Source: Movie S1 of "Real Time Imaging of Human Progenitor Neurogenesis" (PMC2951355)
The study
The authors use time-lapse imaging and immunostaining to follow how human neural progenitor cells (hNPCs) divide and what their daughter cells become. The cells come from human fetal cortex (89 and 94 days gestation) and were expanded as neurospheres for 20 or more weeks.

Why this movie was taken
It is part of the description of cell division in dissociated cultures. Neurospheres were separated into single cells, plated on laminin, and filmed without added growth factors in medium with B27 supplement. It is a single field in greyscale phase contrast, with no fluorescent marker. The cell of interest is one the authors call a radial glia (RG), their name for cells with one or two long projecting processes, many over 100 µm. Other cells of the culture are also in view. Coloured text and pointers were added by the authors. Images were taken every 3 min over 3 days, but the time span of this clip is not stated and many frames of the file are repeats. No clock or scale bar is seen in the first and last frames.

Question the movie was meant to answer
How do the cell body and the long process of a radial glia behave around division, and what do the two daughters look like afterwards?

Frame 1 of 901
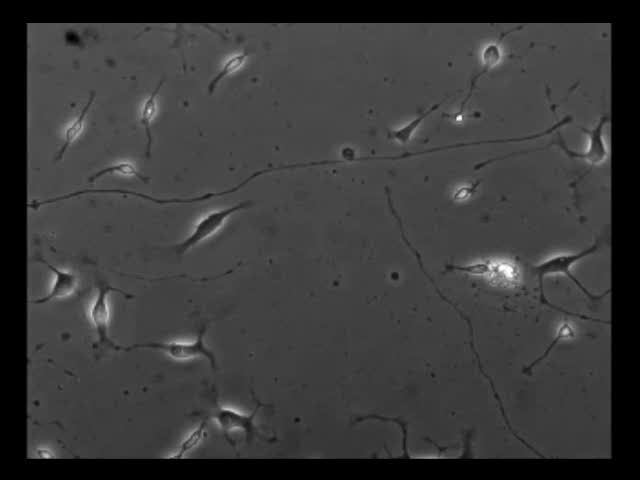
These are human cortical progenitors that have been taken out of neurosphere culture and attached singly to laminin, a matrix they grip mainly through integrins. Without added growth factors, the drive to proliferate is weakened and many cells would be expected to differentiate, though some still divide. In fetal cortex, a radial glial cell keeps its nucleus near the ventricle and extends a long fibre toward the pia. It can round up for mitosis without losing that fibre, which one daughter often inherits. The movie asks whether a lone cell on a flat surface, without tissue to guide it, still behaves this way.

The culture is now a sparse mixture of forms, mostly in interphase shape: small, thick, phase-bright bipolar cells, flatter and darker spindle-shaped cells, and multipolar cells with several branches. One very long, smooth process spans most of the field and ends in a swollen tip, probably a growth cone or endfoot-like ending; a second, beaded one runs out of view. Both suit radial glia, but neither has an obvious cell body in view, so their owners are uncertain. A granular, refractile clump beside one small cell is probably a dying cell. No cell is clearly in mitosis, so this is a pre-division baseline.

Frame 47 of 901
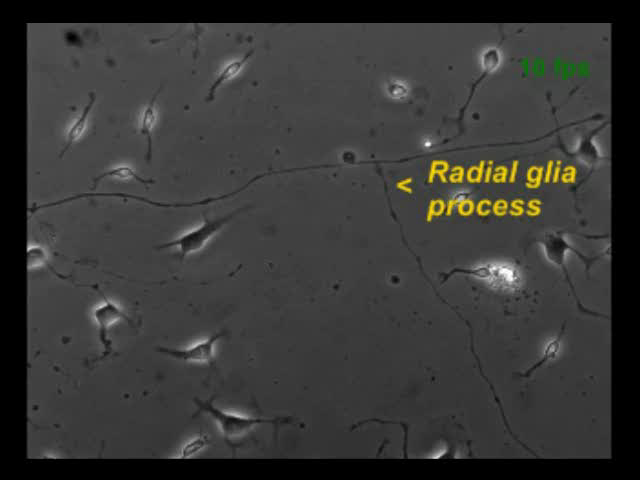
The marked radial glia is still extending its process: the tip has crept forward until it nearly meets, or just touches, the long smooth process crossing its path. The authors' label settles that the beaded process belongs to the radial glia, though its cell body remains out of view. The older shaft barely shifts, so growth is concentrated at the tip, probably by actin-driven protrusion and microtubule extension, while laminin adhesion and bundled microtubules stabilise the rest. The smooth process also lengthens at its swollen end, supporting a growth-cone-like tip.

Neighbouring cells are less stable. The multipolar cell near that end quickly withdraws a thin branch, and several flatter cells repeatedly reshape. One spindle-shaped cell retracts, becomes compact and phase-bright, and moves away. It still sends out short protrusions and shows no cleavage, so migration or weakened adhesion fits better than mitosis. The small bipolar cells mostly hold position, and no cell visibly divides.

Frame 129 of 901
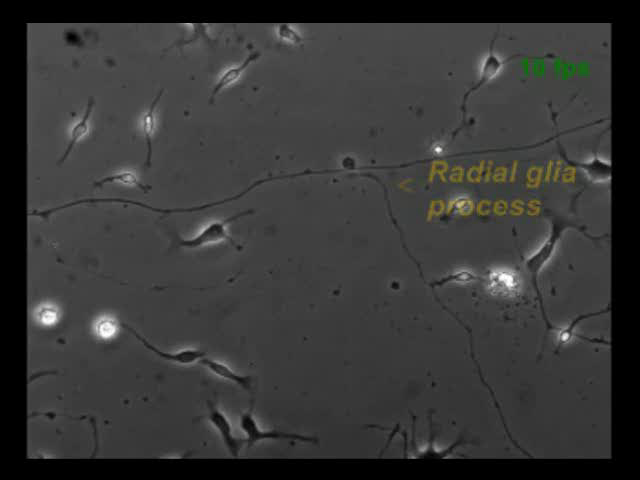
Several short-process progenitors are dividing, so withdrawing growth factors has not stopped the cell cycle here. The spindle-shaped cell below the centre-left withdraws its processes and rounds into a bright sphere, probably as adhesions loosen and cortical actomyosin tension rises. It then splits into two dark, flattened daughters that still touch. The multipolar cell below follows slightly later: it rounds, is caught mid-cleavage, then gives two daughters that spread and regrow processes quickly. Similar early daughter shapes do not yet reveal fate. Two neighbours to the left have now rounded too, probably entering mitosis, though neither has cleaved. A fine strand joins one to the first daughter pair; which cell owns it is unclear.

The marked radial glia process stays intact. Its tip has turned and now runs along the smooth process, suggesting adhesive contact guidance. Its soma remains out of view, so these divisions do not yet answer the movie's question. A small motile cell briefly nears the long process, then leaves.

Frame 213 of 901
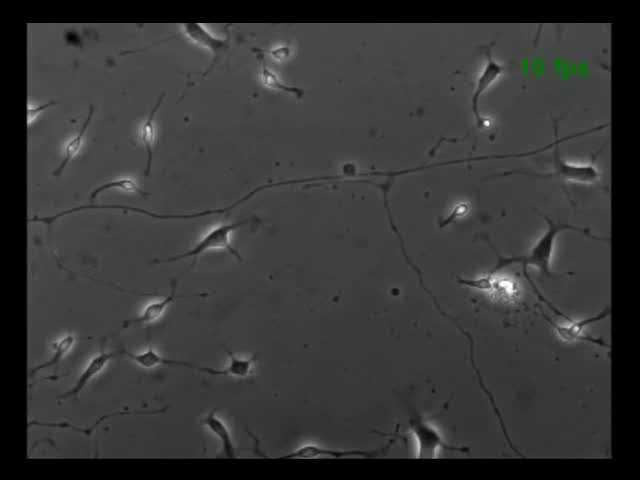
The two rounded progenitors complete mitosis, confirming the earlier reading: both cleave almost together. Their daughters then flatten quickly and regrow processes. Three can be followed close by; the fourth has probably crawled out of view. One soon carries a long, thin process, but a process this new does not establish radial glial fate. The strand that had touched one mitotic cell stays with the earlier daughter as its neighbour cleaves, so it belonged to that daughter. That earlier pair moves apart but is still joined by thin processes; the lower pair also separates, one sister becoming long and bipolar. These daughters are motile, probably through renewed laminin adhesion and actin protrusion.

The radial glia process advances further along the smooth fibre, and its turning point widens into a small triangular web, possibly a branch or adhesion site. This supports contact guidance. Its soma is still unseen. Two small bipolar cells near the top meet, overlap and part; this is migration, not division.

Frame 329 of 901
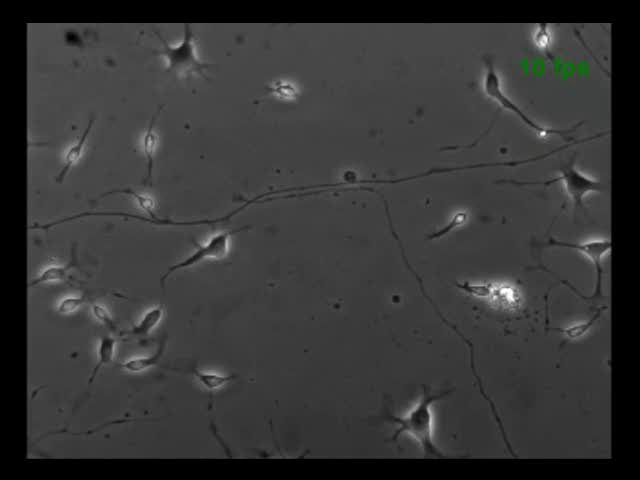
The radial glia is still lengthening its process without dividing. For most of this stretch the tip advances along the smooth fibre, so the two run side by side, further support for contact guidance; by the end it has crossed over the fibre and its swollen end points just clear of it on the far side, so the guide is starting to lose its hold. The triangular web at the bend has disappeared, leaving a smooth curve; it was probably a transient lamellipodium or adhesion, not a lasting branch. Process tension may have rounded the corner. The soma remains out of view.

The earlier daughters and their neighbours keep moving, with no new cleavage visible. More bipolar cells crawl in from the left, and the group becomes a loose, touching cluster. The increase is therefore at least partly immigration. One cell extends a long, curved process and then rapidly withdraws it, showing how briefly a radial glia-like outline can last. Above them, a small bipolar cell moves its soma toward the smooth fibre with its process trailing, suggesting nuclear translocation. A phase-bright cell entering near the top right still has processes, so mitosis cannot be inferred.

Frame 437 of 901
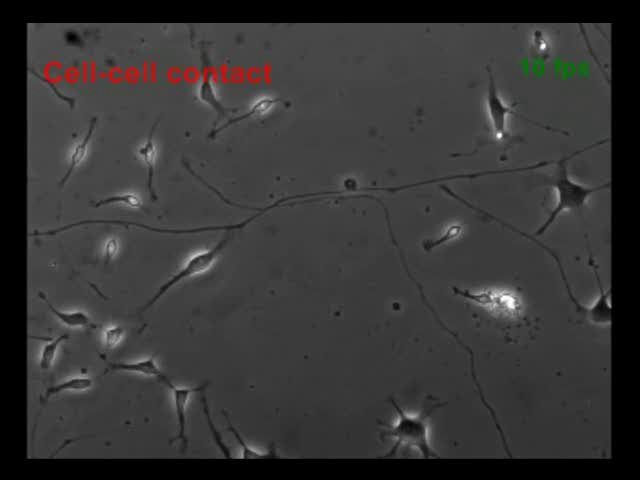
The marked radial glia process now grows well away from its guide. Its tip extends steadily onto open laminin while the shaft behind stays beside the smooth fibre, so contact guidance is optional and matrix adhesion can probably support growth alone. The soma remains out of view.

Another progenitor divides near the top. A multipolar cell there rounds into a bright sphere, which pinches into two touching lobes and then quickly darkens and spreads. Only one daughter stays clearly in view, drawn out to the edge of the field: this is the dark cell that next sends a process to a small bipolar cell and overlaps with it. The bipolar cell also rounded briefly, then elongated as one cell, so rounding alone does not prove division. The authors' new label announces cell contact, although it has no pointer yet.

The spindle-shaped cell below the fibre extends a process that reaches it and stays attached. The small cell whose soma had reached the smooth fibre reverses and moves off, making that contact transient. At the right, a multipolar cell grows a very long process that touches the fibre and then backs off slightly, gaining a radial glia-like outline.

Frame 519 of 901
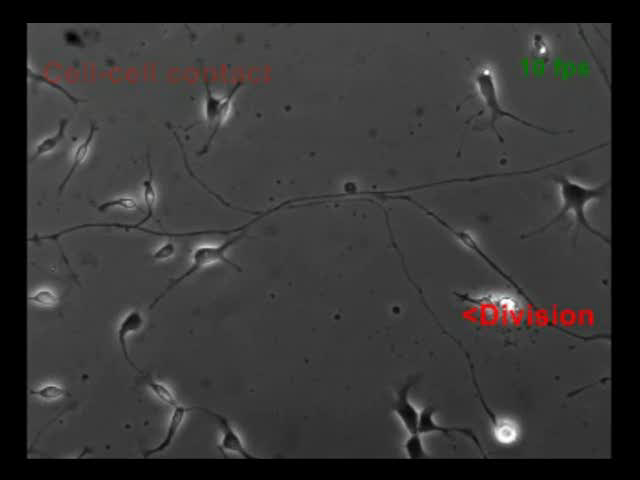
The marked radial glia brings its soma into view, already rounded for mitosis. A phase-bright sphere slides in along the beaded shaft, so the cell is drawing its body up its own process. This suggests somal translocation, probably motor-driven. The long process stays extended and attached, unlike the withdrawn processes of the short-process cells. The authors' division label supports mitosis, but cleavage is not yet visible. At its far end, the tip is met by a swollen process that the dark cell sends out, evidently the flagged contact; the dark cell then draws back, leaving only a fine thread between them, so the contact is brief.

The lower multipolar cell retracts its branches and rounds, and the sphere breaks into three bright lobes that become three dark, spreading bodies. This looks like a tripolar division, although nuclei cannot be seen. At the right, the long process regains the smooth fibre as its soma leaves view. A small bipolar cell mounts that process and mostly stays there, attached rather than clearly migrating along it.

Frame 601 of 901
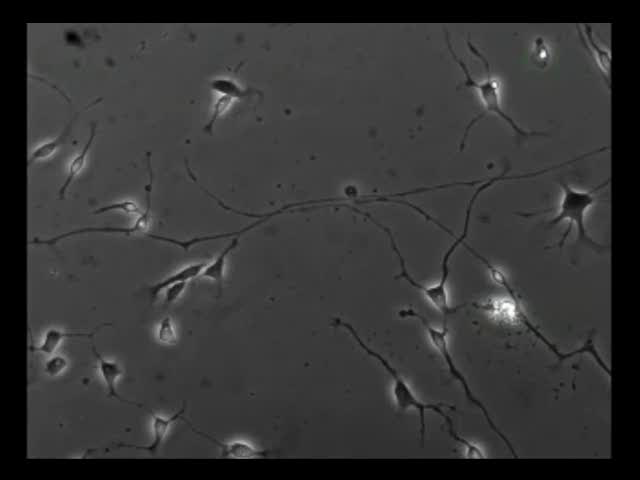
The radial glia completes division while keeping its long process. Its rounded soma climbs rapidly, about seven of its own diameters, and cleaves as the climb ends into two bright daughters that soon darken and spread. Outer radial glia in human fetal cortex make a similar jump just before cytokinesis, which depends on non-muscle myosin II [PMC7467727]; a related mechanism is likely here, though this movie does not test it.

One daughter inherits the old process, which becomes thin and beaded during mitosis while its distal tip draws back a little. Human radial glia in tissue also thin their fibre to a string of varicosities in mitosis [PMC5290330]. This daughter also sends a thick new process that first touches the small bipolar cell and then reaches the smooth fibre. Its sister starts with short stubs and quickly grows a long process the opposite way, so both now look radial glia-like, one by inheritance and one by regrowth. Shape alone does not show that they share a fate.

The spindle-shaped cell touching the fibre also rounds, cleaves and re-spreads; one daughter regains contact, and the fibre kinks nearby, perhaps under tension. The small bipolar cell, earlier mostly stationary, now slides down its supporting process.

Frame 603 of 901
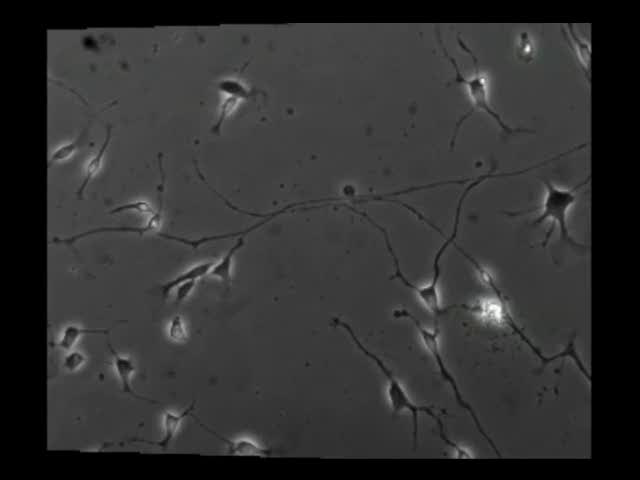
No biological time passes here: the same exposure is still showing, and the field narrows only because of an editing transition, so the inward shift of every cell is not contraction, retraction or migration.

The two radial glia daughters therefore keep the arrangement they reached after division. The upper one still carries the old beaded process along the smooth fibre, plus its thick newer process reaching that fibre. Its sister keeps the long process pointing the opposite way. The somata remain close and appear joined by a thin strand, which could be a process contact or a leftover of cytokinesis. The upper daughter had been extending and withdrawing a short process toward its sister shortly before, so a process contact is more likely. The daughters of the spindle-shaped cell also stay grouped, one still touching the fibre, and the small bipolar cell remains on its supporting process. Both radial glia daughters hold a process-bearing shape at this point, but a repeated image says nothing about how stable that shape is, or about fate.

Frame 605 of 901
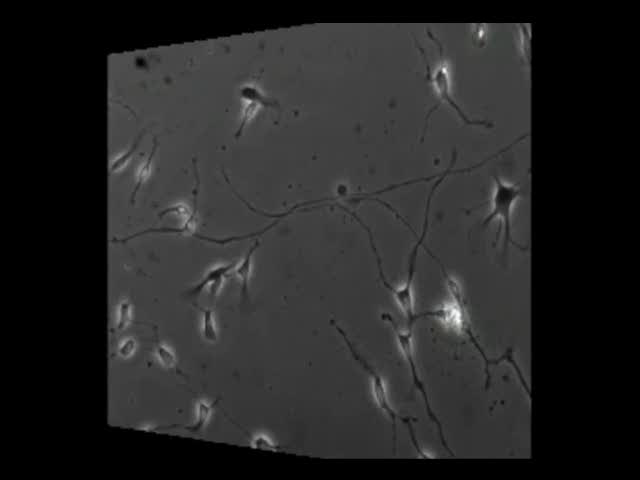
The radial glia daughters keep their post-division form while smaller cells around them continue to remodel, so the culture is still active and the process-bearing shape is the more stable one here. The upper daughter retains the old process along the smooth fibre and the thick newer one that crosses it; its sister keeps its long opposite process, and the thin link between their somata persists. The continuing narrowing of the field is the editing transition, not contraction.

Below the spindle-shaped cell's daughters, the compact bright cell lengthens into a darker, bipolar form and appears to send a fine protrusion toward them, probably as it spreads on laminin. Those daughters stay grouped, one still close to or touching the fibre, but their outlines become more slender and branched. At the far right, the long supporting process shows a short new side branch near its fork, and the small bipolar cell edges a little further along it. No new cleavage is visible.

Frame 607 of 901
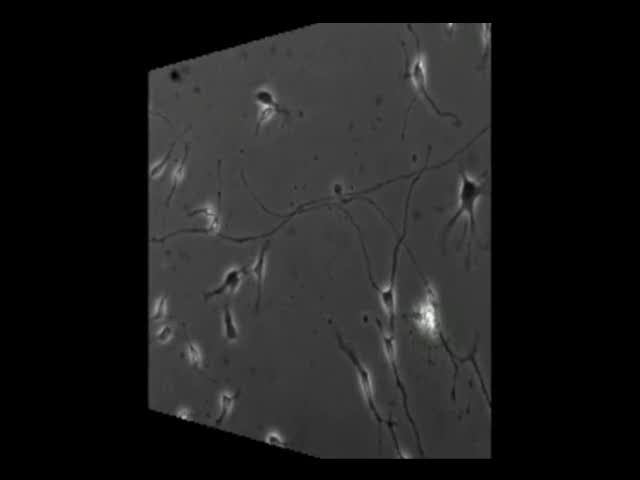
The radial glia daughters remain stable and process-bearing, while their finer side protrusions and the shorter-process cells keep changing. The upper daughter still holds the inherited process, whose distal end is essentially unchanged, and the thicker process crossing the smooth fibre. Its sister keeps the long opposite process, and the somata still appear linked. Meanwhile, the sister's short, swollen-ended side process pulls back, and the short lateral process running from this pair toward the bright clump thins but can still be traced. Established shafts are probably held by bundled microtubules and laminin adhesion, whereas thin, actin-rich protrusions turn over faster.

Of the spindle-shaped cell's daughters, one draws into a more compact body with a narrower trailing process, while the other lengthens below its soma and stays close to the fibre. The bipolar cell beneath them loses its fine protrusion, so that contact attempt was transient. At the far right, the side branch on the supporting process lengthens. The field's continued narrowing is only the transition, and no cell visibly divides.

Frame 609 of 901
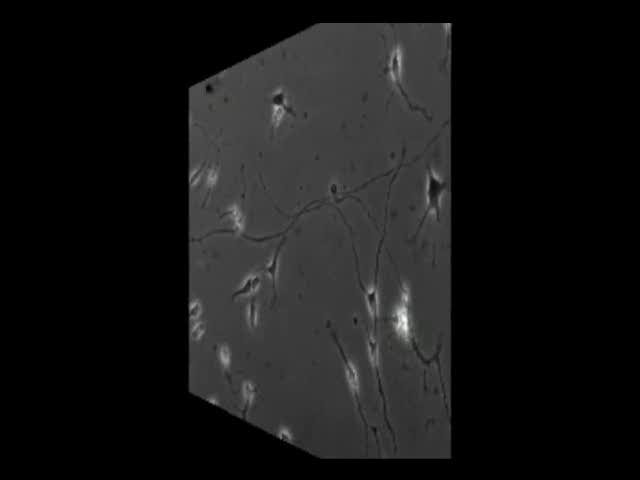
The radial glia daughters again hold their form. The inherited process keeps its course along the smooth fibre and away from it, the thicker process still crosses the fibre, the short process toward the bright clump is still there, and the sister's opposite process stays extended. This further supports stable shafts alongside faster turnover in the less polarised cells.

Of the spindle-shaped cell's daughters, the one nearer the fibre now clearly reaches it with its upper process, which had been only close to or just touching it. This is probably renewed protrusion followed by adhesion, so contact with the fibre is repeatedly made and lost. The short bridge to its compact neighbour fades, and that neighbour becomes bright-edged and slightly lobed. With no rounding beforehand, this looks more like reshaping or overlap with the small cell beside it than another division.

The small bipolar cells farther left are now too compressed by the narrowing transition for their fine processes to be judged.

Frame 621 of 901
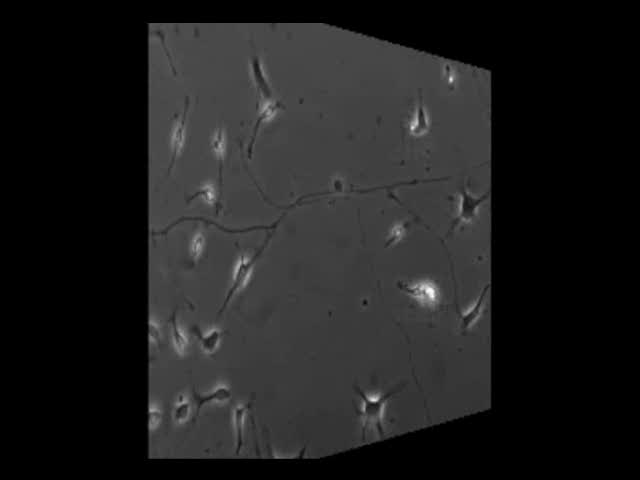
The missing radial glia daughters have not died, fused or migrated away; the editing transition has evidently returned us to an earlier, pre-division state. Several independent cells agree: the spindle-shaped cell is again a single body attached to the smooth fibre, the lower multipolar cell is again undivided with its branches spread, and the dark and bipolar cells near the top again overlap. Cells do not reverse cytokinesis together, so none of this change is biological time moving forward.

The state falls between the radial glia tip leaving its guide and its soma arriving for mitosis. The thin, beaded shaft runs down from the fibre with no cell body on it, while the distal process has left the fibre and approaches the upper pair, close to the contact flagged earlier. At the right, the other long process has its tip at or near the fibre. Seeing this again underlines that the radial glia process was established well before division; it says nothing new about the daughters' stability or fate.

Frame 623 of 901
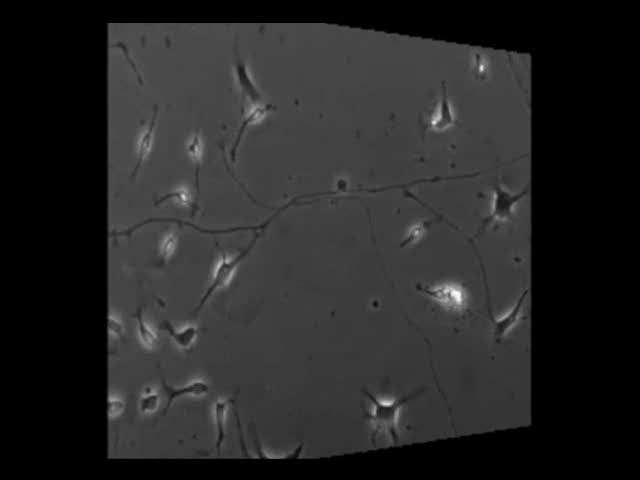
The radial glia is still in the replayed pre-division state, and nothing has changed: the same exposure is being shown, and the field widens again only through the editing transition, so cells moving apart is not migration. Its thin, beaded shaft still carries no soma, and the distal process keeps its course along the smooth fibre and then out beside the upper pair, with its tip still close to the bipolar cell's lower process.

Neighbouring cells keep the same contacts. The spindle-shaped cell remains undivided and anchored to the fibre by its main process, while its fine second protrusion points toward the same fibre. The small bipolar cell at the right lies close to the long process it mounts later in this sequence, as the first showing revealed. The lower multipolar cell keeps its branches spread, with no mitotic rounding. Small differences in fine processes reflect how sharply the tilted field is drawn, not cell behaviour.

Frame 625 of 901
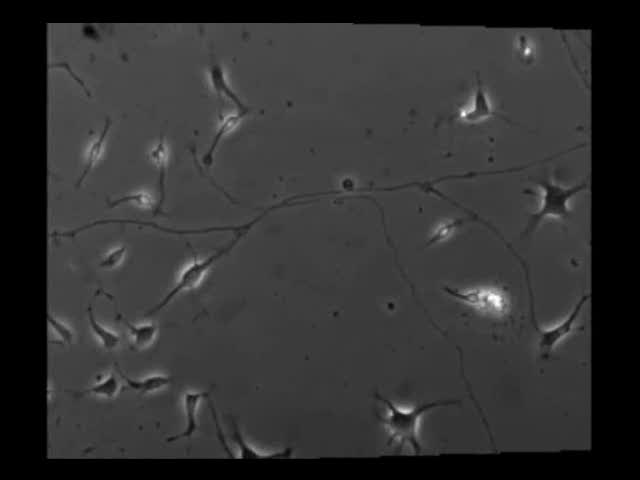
The radial glia stays in the replayed pre-division state, with a bare shaft and its distal tip still close to the upper bipolar cell, while its neighbours make and loosen contacts. The dark cell draws its body back from that bipolar cell but remains joined by a drawn-out process, so adhesion at the contact outlasts the overlap. The bipolar cell's lower process now ends in a darker swelling beside the radial glia tip, perhaps a growth cone, although contact is not clear.

At the right, the long process now meets the smooth fibre at a small, thickened junction, and the small bipolar cell extends its process to that long process, probably attaching before it mounts. The lower multipolar cell lengthens one branch, and the small cell beneath the left part of the fibre becomes darker and spindle-shaped, as if spreading on laminin. The spindle-shaped cell remains anchored and undivided. The field's widening is the transition, not movement, and no cell rounds for mitosis.

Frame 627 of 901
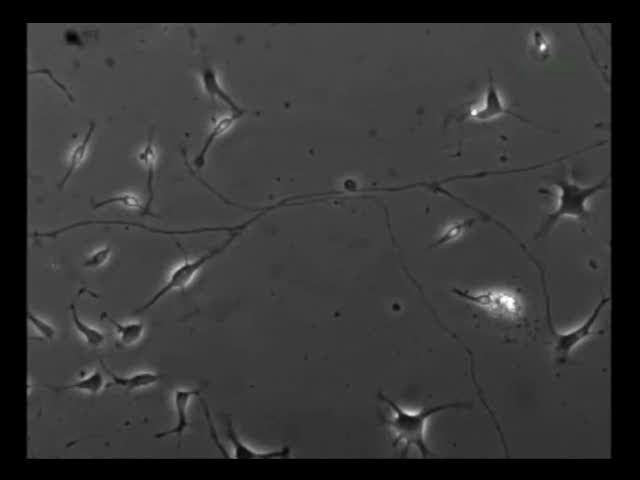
The radial glia still holds its pre-division form, and no biological time has passed: this is the same exposure, now shown flat as the transition ends. Its beaded shaft carries no soma, and its tip lies beside the bipolar cell's swollen process with a small gap, so contact there remains unproven.

The clearer view settles some fine contacts rather than showing new ones. The spindle-shaped cell holds its main process on the smooth fibre and has a fine second protrusion that nearly or just meets the same fibre, probably an actin-driven probe from an already anchored cell. At the right, the long process meets the fibre at a small, thickened junction, while the small bipolar cell's process comes close to the long process without a certain contact, so the attachment suggested earlier may be only close approach. The dark cell remains joined to the bipolar cell by its drawn-out process. No cell rounds or divides.

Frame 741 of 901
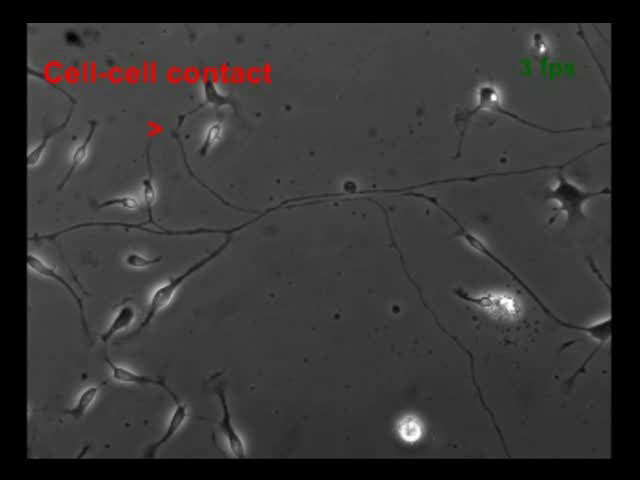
The marked radial glia makes its flagged contact, and the slower replay shows that its partner does most of the reaching. The radial glia tip creeps forward only slightly, while the dark cell pulls away from the bipolar cell, turns and quickly sends out a swollen-ended process that meets the tip. The suspected bipolar partner instead withdraws from the gap, so the pointer refers to the dark cell. Probably both tips probe with actin-rich protrusions before adhering; phase contrast cannot show a junction or signalling. The radial glia shaft still carries no soma.

The lower multipolar cell draws in its branches, then rounds abruptly into a bright sphere and stays uncleaved, as expected early in mitosis. At the right, the small bipolar cell reaches the long process, then mounts and aligns with it, while that process straightens as its own soma moves outward, probably under tension. The spindle-shaped cell loses its fine second protrusion but keeps its main attachment to the fibre.

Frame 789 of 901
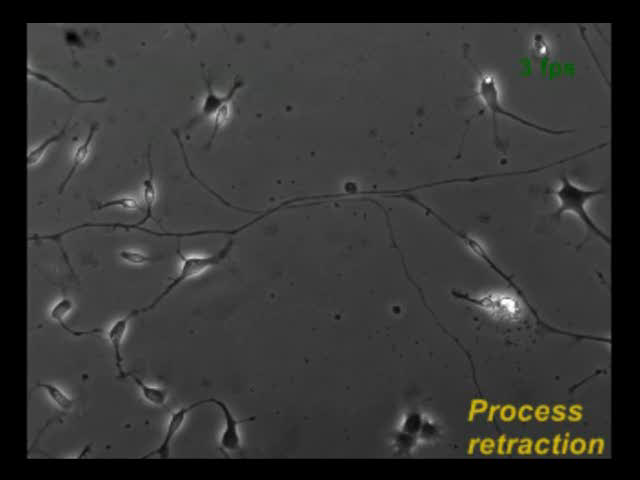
The contact between the marked radial glia and the dark cell proves brief, and the dark cell is the one that leaves. Its connecting process thins, detaches and is drawn back to a stub as the cell regroups with the bipolar cell. The radial glia tip stays almost in place, so no lasting adhesion is evident. The new retraction label has no pointer; it may refer to this withdrawal or to the radial glia's near shaft, where the soma will arrive but is not yet visible.

The rounded lower cell stays spherical, then breaks into three bright lobes and quickly darkens into three spreading bodies. No neighbour joins it, so all three come from this one cell. Three lobes forming together favour tripolar division over a large bleb or shed fragment, though phase contrast cannot show whether each body has a nucleus.

The spindle-shaped cell shifts its soma up its anchored process and sends a second process to the fibre, probably through adhesion-dependent pulling.

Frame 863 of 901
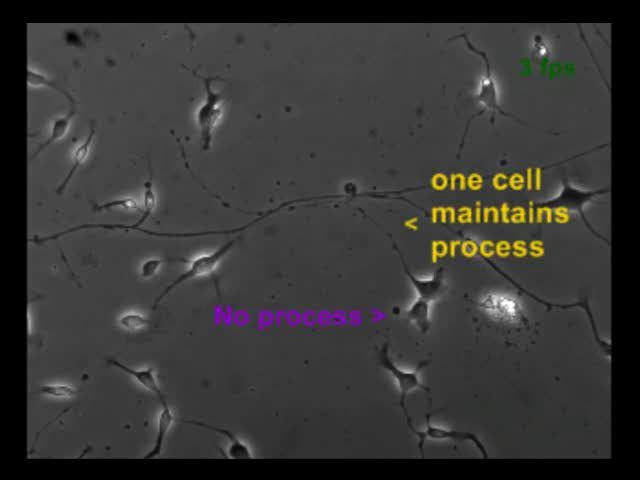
The marked radial glia now answers the movie's question: it retracts the near part of its process by pulling its soma up it, but keeps the far part through division. The soma enters already rounded and climbs about seven of its own diameters while the shaft ahead shortens, straightens and becomes thinner and more beaded; it then cleaves into two bright daughters that quickly flatten and darken. The distal tip shifts by less than one soma diameter, so its adhesion probably anchors the pull, perhaps with actomyosin contraction, which phase contrast cannot test. A fine thread from the dark cell briefly rejoins the tip during the climb and is gone by cleavage. This settles the retraction label as the radial glia's own shaft, not the dark cell's withdrawal.

The daughters first form side by side, almost at right angles to the process, which enters at the furrow between them. The pair then pivots as it spreads, and the process stays with the upper cell only; the authors label the sister as lacking one. In human fetal tissue, radial glia that cleave vertically likewise keep the fibre, and one daughter retains it [PMC5290330]. Unequal inheritance does not prove unequal fate: human basal radial glia show no link between the two [PMC11098750].

The three bodies from the lower division spread and move apart, growing processes.

